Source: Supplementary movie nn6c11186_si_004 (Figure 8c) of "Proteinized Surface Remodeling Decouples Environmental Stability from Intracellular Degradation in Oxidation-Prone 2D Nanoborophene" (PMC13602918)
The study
The authors coat borophene (BPH), an oxidation-prone sheet material of boron, with human serum albumin to make "PBPH", and compare how BPH and PBPH behave outside and inside cultured A549 human lung cancer cells.

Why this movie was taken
It is part of the live, label-free imaging of cells exposed to PBPH. No dye is used: grey level is refractive index from low-coherence holotomography (bar 1.321 black to 1.372 white). The paper says control A549 cells also contain high-index lipid droplets, so a bright spot alone does not identify PBPH. The paper does not say what the dark extracellular clumps are. Single panel; the caption says the 12 h timelapse goes through the Z-axis, so some changes may be focus changes. The printed clock runs from 06:30 to 12:00 h in the usable frames (196 to 361 of 361, 2 min apart). PBPH dose and time of addition relative to the clock are not given. Scale bar 5 µm.

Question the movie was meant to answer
Do cells interact with PBPH, and does the material's position or appearance change over time and depth?

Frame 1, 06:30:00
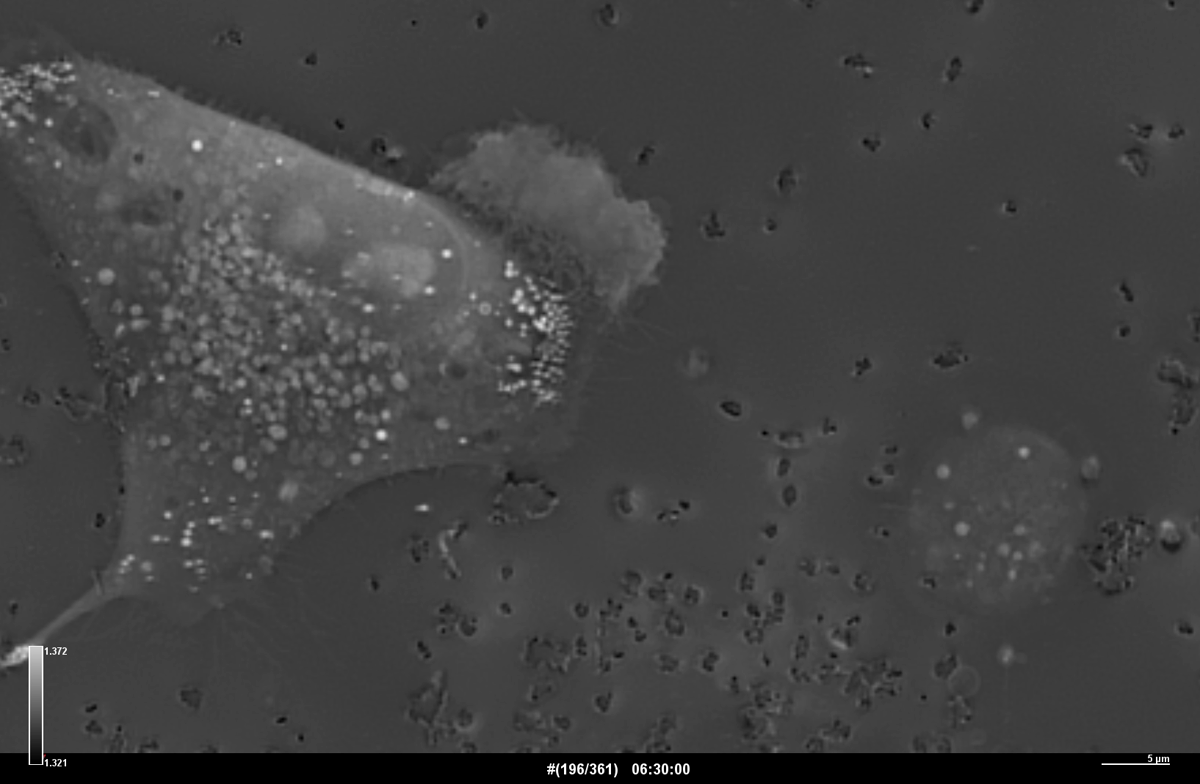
The system is an adherent A549 lung cancer cell sharing its substrate with material from a PBPH exposure. Contrast is refractive index, so protein-rich or lipid-rich structures stand out from watery cytoplasm without any label. The nucleus lies close to one edge of the cell, its envelope a faint arc around two dense nucleoli. Beside it are packed dozens of round, moderately dense organelles, roughly 1 µm across, probably late endosomes and lysosomes or the lamellar bodies that type II-like A549 cells can make. Smaller, much denser granules gather toward the cell's ends and margin; lipid droplets are the simplest reading, but internalised PBPH cannot be excluded. A few low-index compartments look like fluid-filled vacuoles.

The cell is spread and polarised, with a thin tapering process at one end, a ragged-edged, ruffle-like lobe beyond the nucleus and fine fibres at its borders, the actin-driven surface through which such cells probe their surroundings and take up fluid and particles. Nearby, a faint round body with granules may be a cell fragment or a cell out of focus. Unidentified dark clumps litter the substrate, some against the cell margin. The experiment asks whether the cell contacts, moves or internalises this material; proximity in one frame shows none of these.

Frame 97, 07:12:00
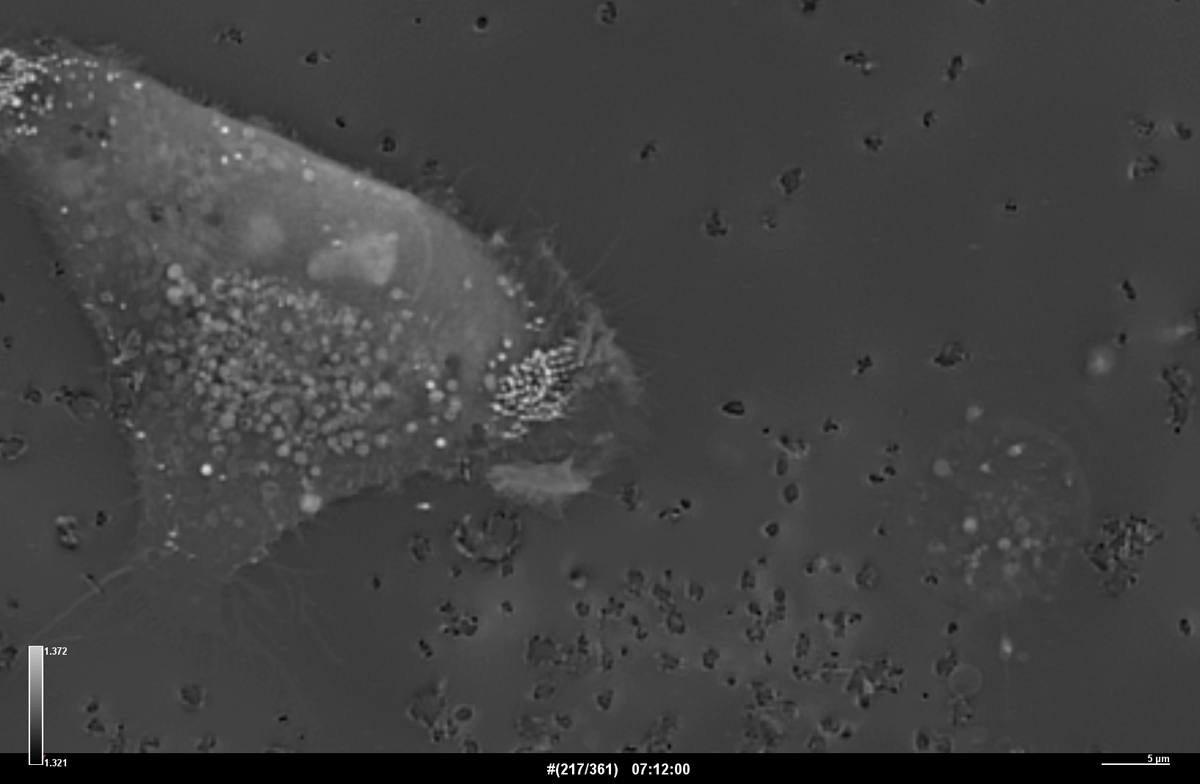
The cell is remodelling both ends at once, letting go of its tail while rebuilding its front every few minutes. The tapering process retracted within the first several minutes, briefly gathering into a dense knob at its base, and left thin retraction fibres where adhesions still hold, probably through actomyosin contraction. At the opposite end the lobe beside the nucleus shrank and rounded up, ruffles appeared farther round the margin by 06:40-06:44, a broad sheet spread by 06:58, and only a small flap and spiky remnants remain. Such cycles suggest actin-driven extension on weak adhesions; the nucleus has not advanced with them but slid about 2 µm toward the rear.

Behind this front the dense granules, first strung in a band, have packed into a compact patch, probably by cytoskeletal transport or flow.

Most clumps stayed put, but a ring-shaped one beside the organelle cluster's flank kept changing outline and shifted about 3.5 µm after 07:04, while a rod-shaped neighbour swung round. Both moved before the new flap touched them, so they are probably loosely held and rocked by the medium, though the cell may have tugged them; no uptake is visible.

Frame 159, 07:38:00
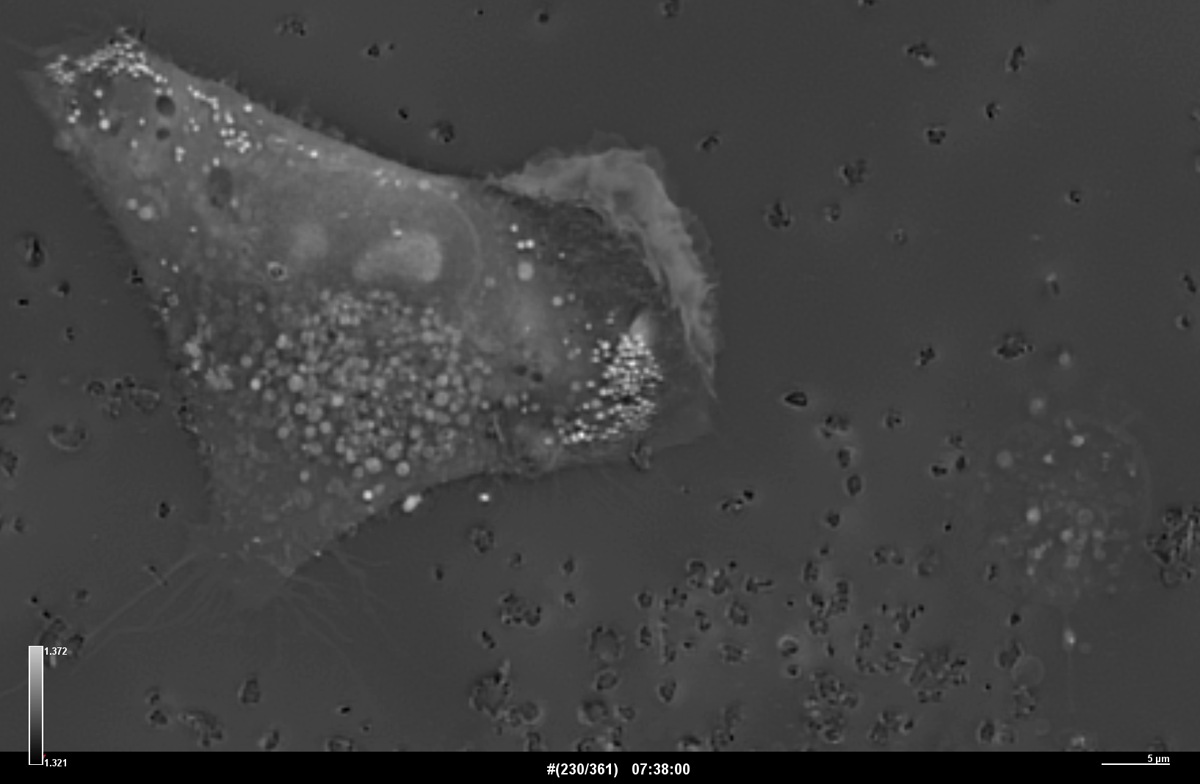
The cell has swung its protrusive activity from one flank of its front to the other in under half an hour, and probably picked up extracellular material on the way. The flap on the side nearer the organelle cluster spread into a broad sheet by about 07:20-07:26, then folded back by 07:34 as a thin arc rose beyond the nucleus. By 07:38 that arc is a thick, wavy ruffle several micrometres out, bordering a thin lamella. Rac-driven actin assembly probably shifted sites, though labels would be needed to show it. The nucleus slipped about 1.5 µm rearward instead of following. The dense granules remain one patch, now a little nearer the leading edge.

The ring-shaped clump crumpled against the flap's leading edge at 07:14. By 07:16 it was gone, and a blurred, dense body about 3 µm wide had appeared at the flap's base, some 6 µm inward; the rod-shaped clump vanished by 07:18. Retraction left their ground empty while neighbouring clumps kept their places, so focus alone is an unlikely cause. The flap probably carried the ring inward over its surface. A dense particle has also sat against the margin since about 07:28. Internalisation is not shown.

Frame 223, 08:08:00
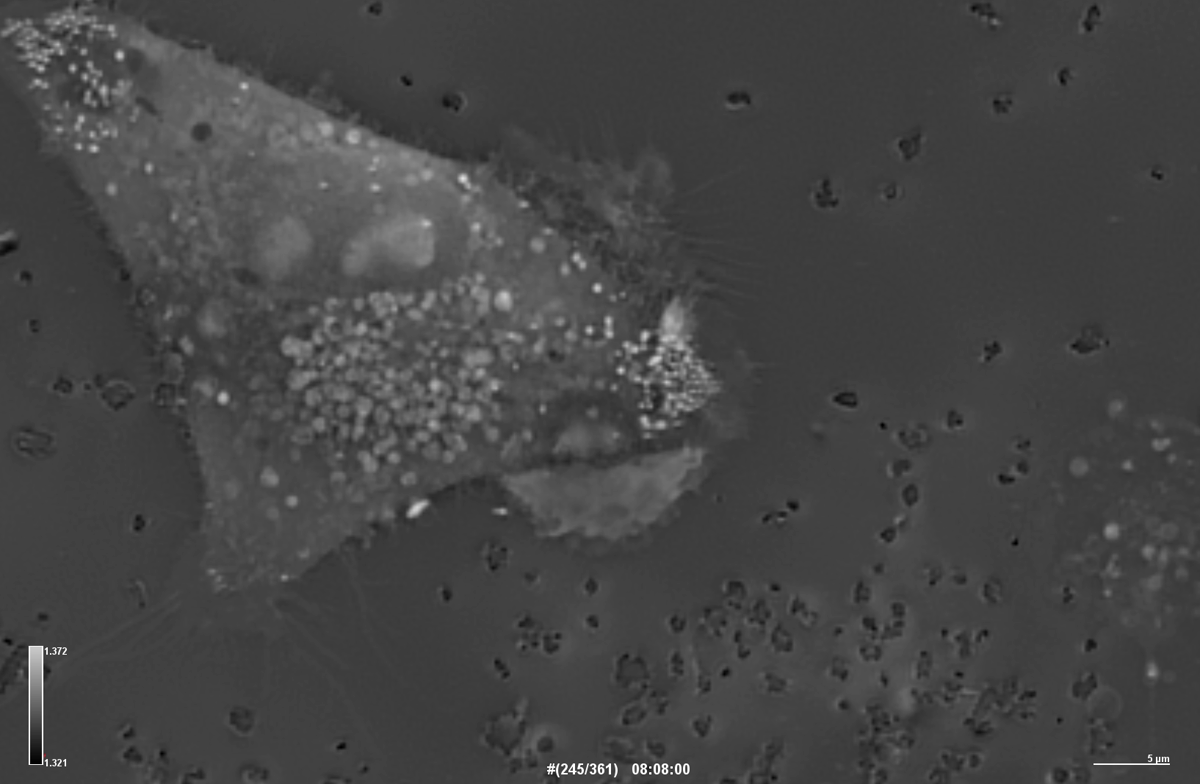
The cell has run one full protrusion cycle and handed its activity back to the opposite flank, still without gaining ground. The ruffle beyond the nucleus spread into a broad sheet by 07:44-07:48, then took longer to fail: it narrowed from 07:54, was a remnant by 08:02, and is now a ragged, low-index residue with retraction fibres. That suggests adhesions too weak to hold the sheet against actomyosin pull. Small folds on the other flank preceded the new flap. Competition for Rac activity or membrane tension could couple the two sides, but I am guessing.

The dense granules trailed along the base of the spreading sheet, then gathered again beneath a dense cone that kept its place against the clumps, perhaps an anchored actin-rich structure. Other granules left the flank to crowd the rear tip. The nucleus has slipped rearward about a micrometre.

A blurred, partly dark-rimmed body about 3 µm wide hung on the opposite margin from 07:44 to 08:02, where the ring-shaped clump had been drawn in, and now lies behind the new flap. It is probably that clump, riding on the cell out of the focal plane; folded membrane is possible, and uptake remains unshown.

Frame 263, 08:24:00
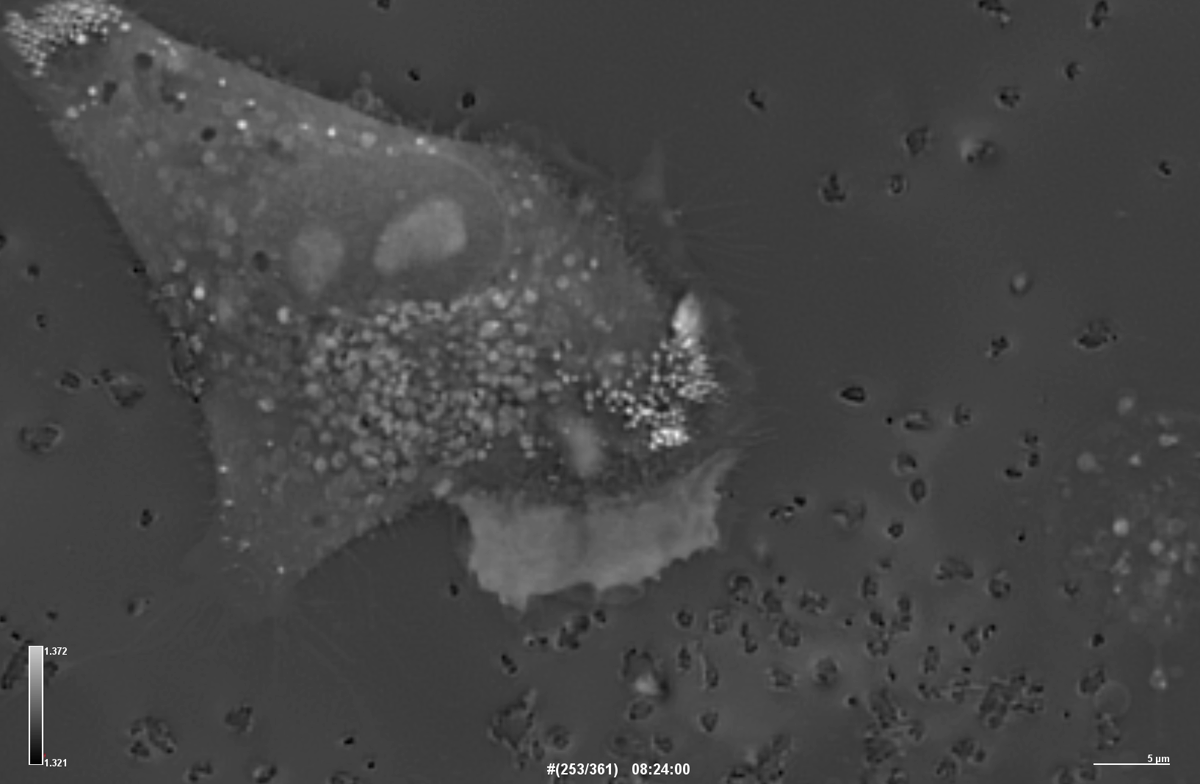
The cell is now turning protrusion into a small displacement of its body, which earlier cycles failed to do. The new flap has lengthened and widened into a scalloped sheet, its edge advancing about 3-4 µm, while the residue on the opposite flank withdrew almost completely. Corrected against the clumps, the nucleoli moved forward by roughly 1 µm, and the trailing corner pulled in by several micrometres. Actin polymerisation probably drives the sheet, with its better hold letting actomyosin tension draw the body forward; lasting migration is not yet shown.

The front granules have spread toward the flap's base while the cone persists, and the rear granules have packed more tightly into the tail tip.

The sheet now covers the sites of at least three clumps, while those just ahead of its edge have largely kept their places. The blurred body drawn in earlier stays behind the sheet's base. A high-index particle at the margin rounded, dimmed and shifted about 2 µm toward that base; membrane drag or focus could explain this. None of these changes establishes uptake or identifies PBPH.

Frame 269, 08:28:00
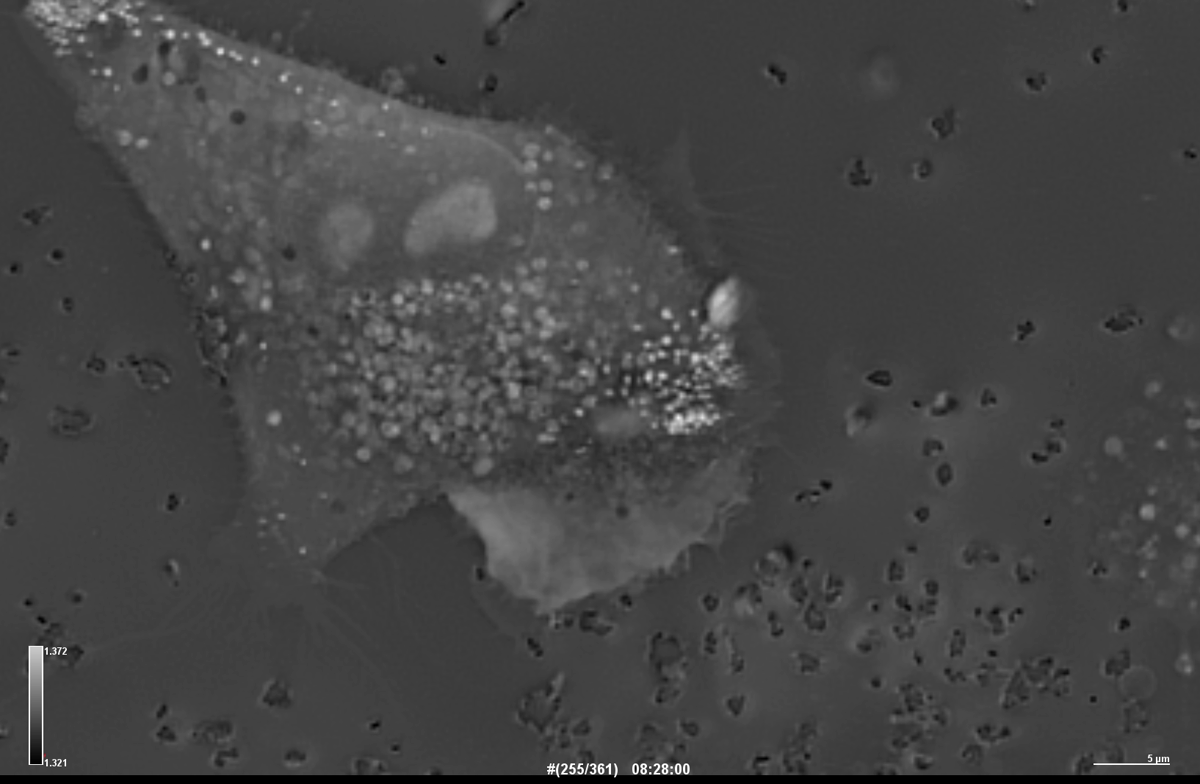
The cell is now reshaping its new sheet more than it is moving its body. Once whole-field drift is subtracted, the nucleoli stay within a fraction of a micrometre, so the earlier forward step has at least paused. By 08:26 the side of the sheet toward the cone had dimmed. By 08:28 only a wedge of dense lamella remained on the other side, its point about 1 µm farther out. Local actin assembly probably continues there while the dim side thins or lifts from focus.

The rear granules are leaving their tight tail cluster, and by 08:26 some lined one cell edge in single file toward the nucleus, which suggests microtubule-based transport. The front granules have loosened into a wider cloud, though a focal shift could contribute.

Clumps just beyond the sheet's tip held their places as it reached them, so it is not pushing them ahead. Elsewhere, blurred clumps appear and vanish away from the cell, probably drifting in the medium, so a single missing clump is poor evidence of uptake.

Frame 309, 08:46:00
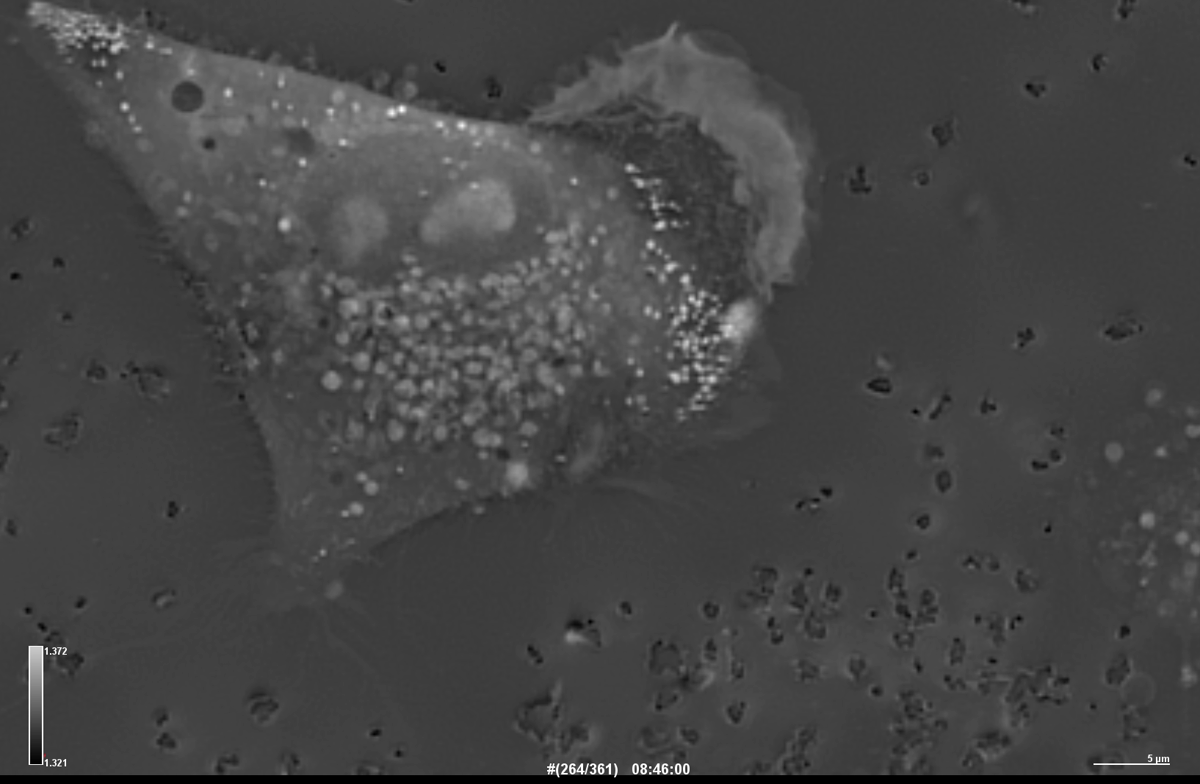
The cell has abandoned the flap I credited with better hold and rebuilt its front on the opposite flank, so that hold was only temporary. The last wedge narrowed by 08:32, collapsed to a ragged fringe by 08:36 and left a smoother margin by 08:40. By then an arc beyond the nucleus was already rising; it is now a broad ruffle bordering a thin, fibrous, low-index lamella, reaching roughly 8 µm out. Collapse preceding regrowth would fit competition between the flanks for Rac activity, actin or membrane, though the order alone does not show coupling.

The front granules fanned from their patch into a band along the new sheet's base, while the cone still marks its end. The nucleoli moved nearly 2 µm toward this flank, mostly by 08:40, before the new ruffle had spread. Contraction of the failing side may therefore shift the body more than pull from the new front.

The withdrawn flap left bare substrate: at least four clumps that it had covered or touched are gone, while others just beyond its tip remain in focus. The cell probably swept or lifted them, though none can be followed. The dense particle at the margin since 07:28 and the blurred body beside it persist; uptake remains unshown.

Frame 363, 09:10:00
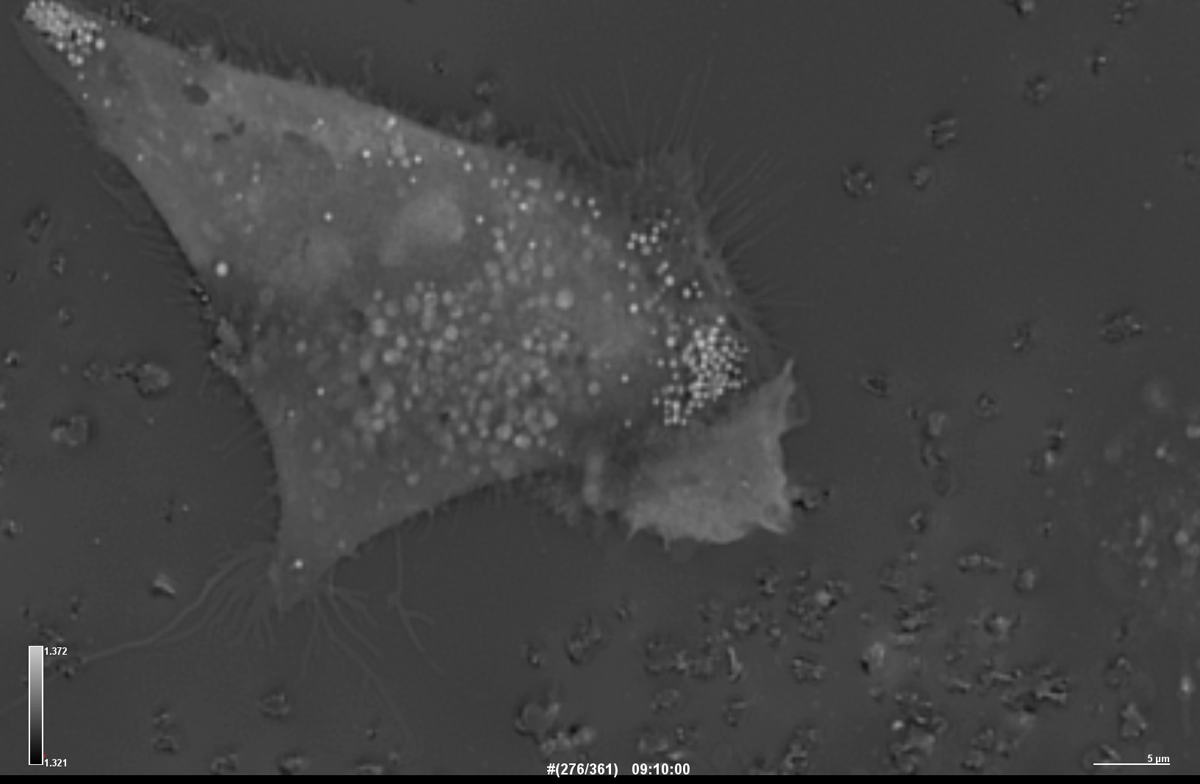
The cell is passing protrusion round its front as a travelling wave, without the full collapse between flanks inferred earlier. The ruffle beyond the nucleus stayed broad until 08:54. By 08:58 its nucleus-side half had withdrawn while a compact sheet stood farther round; the sheet slid past the cone site by 09:02, joined the opposite flank by 09:04 and now fills it. Actin assembly probably ignites ahead and fades behind, as in Rac- and PI3K-linked waves in other cells, weakening my picture of two competing flanks. Straight retraction fibres mark the abandoned side.

The dense granules drew into a tight patch behind the passing sheet. The cone is no longer distinct, though focus has shifted, probably toward the substrate.

Against the clumps, the nucleoli slipped about 2.5 µm, rearward and toward the flank the sheet now fills, so the body is not simply drawn toward the front.

A clump touched by the sheet's edge stayed essentially in place, but a smaller one that the ruffle crossed at 08:46 is missing from the bare ground it left. The sheet probably lifted or dislodged it; uptake is not shown.

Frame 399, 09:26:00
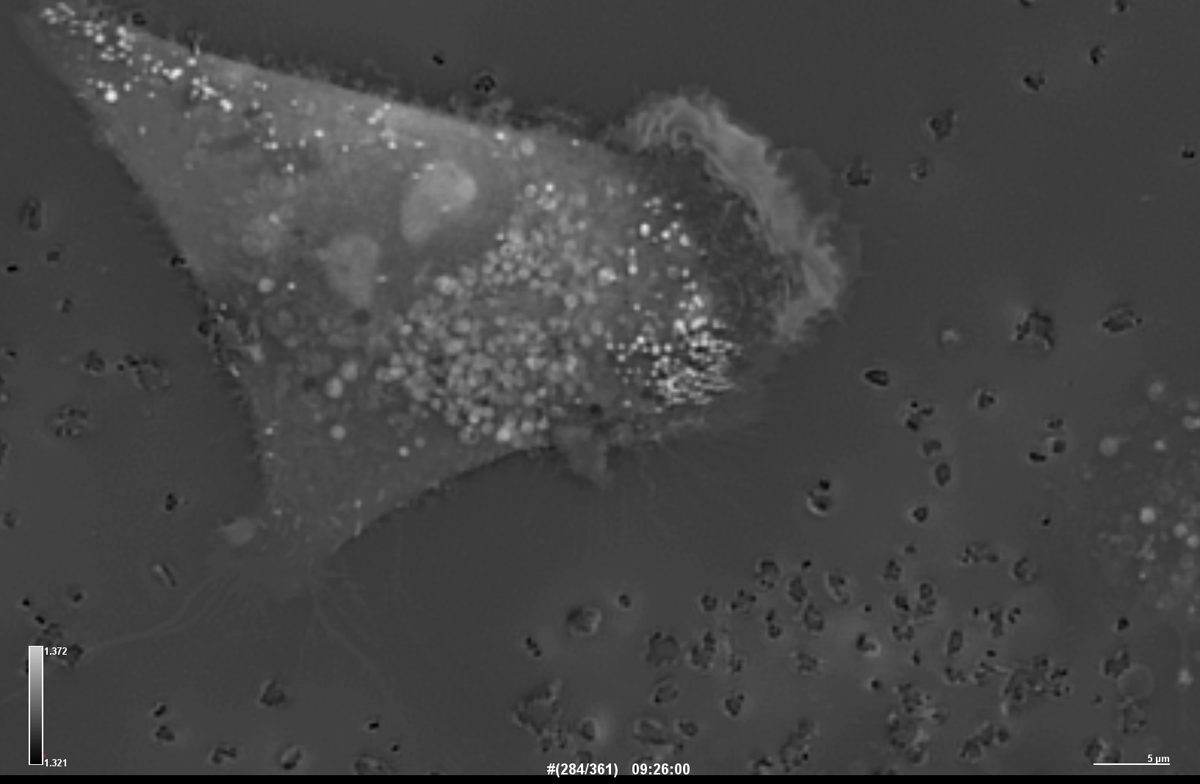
The cell has let one protrusive wave die on its flank while starting another at the front, and the two overlap. The old sheet kept sliding rearward along the flank beside the organelle cluster through 09:14, shrank to a rounded lobe by 09:20, and is now a small fold. A faint new patch appeared ahead of the granules by 09:18 and grew mainly back toward the nucleus's flank, reaching a broad, wavy ruffle by 09:26. Regrowth before full collapse fits actin waves that exhaust one region and re-ignite in a recovered one better than strict alternation, though shared actin or membrane may still limit both.

Front granules are fanning from their patch toward the new ruffle's base, while rear granules have spread out of the tail tip along one edge. The nucleoli moved about 1 µm against the clumps, mainly sideways toward the old sheet's flank, so the body is still not following the new front.

A dense knob above the granule patch reappeared as focus rose, so the cone probably persisted. The blurred body is again visible behind the shrinking fold, and the clump at the new ruffle's edge has stayed put; uptake is not shown.

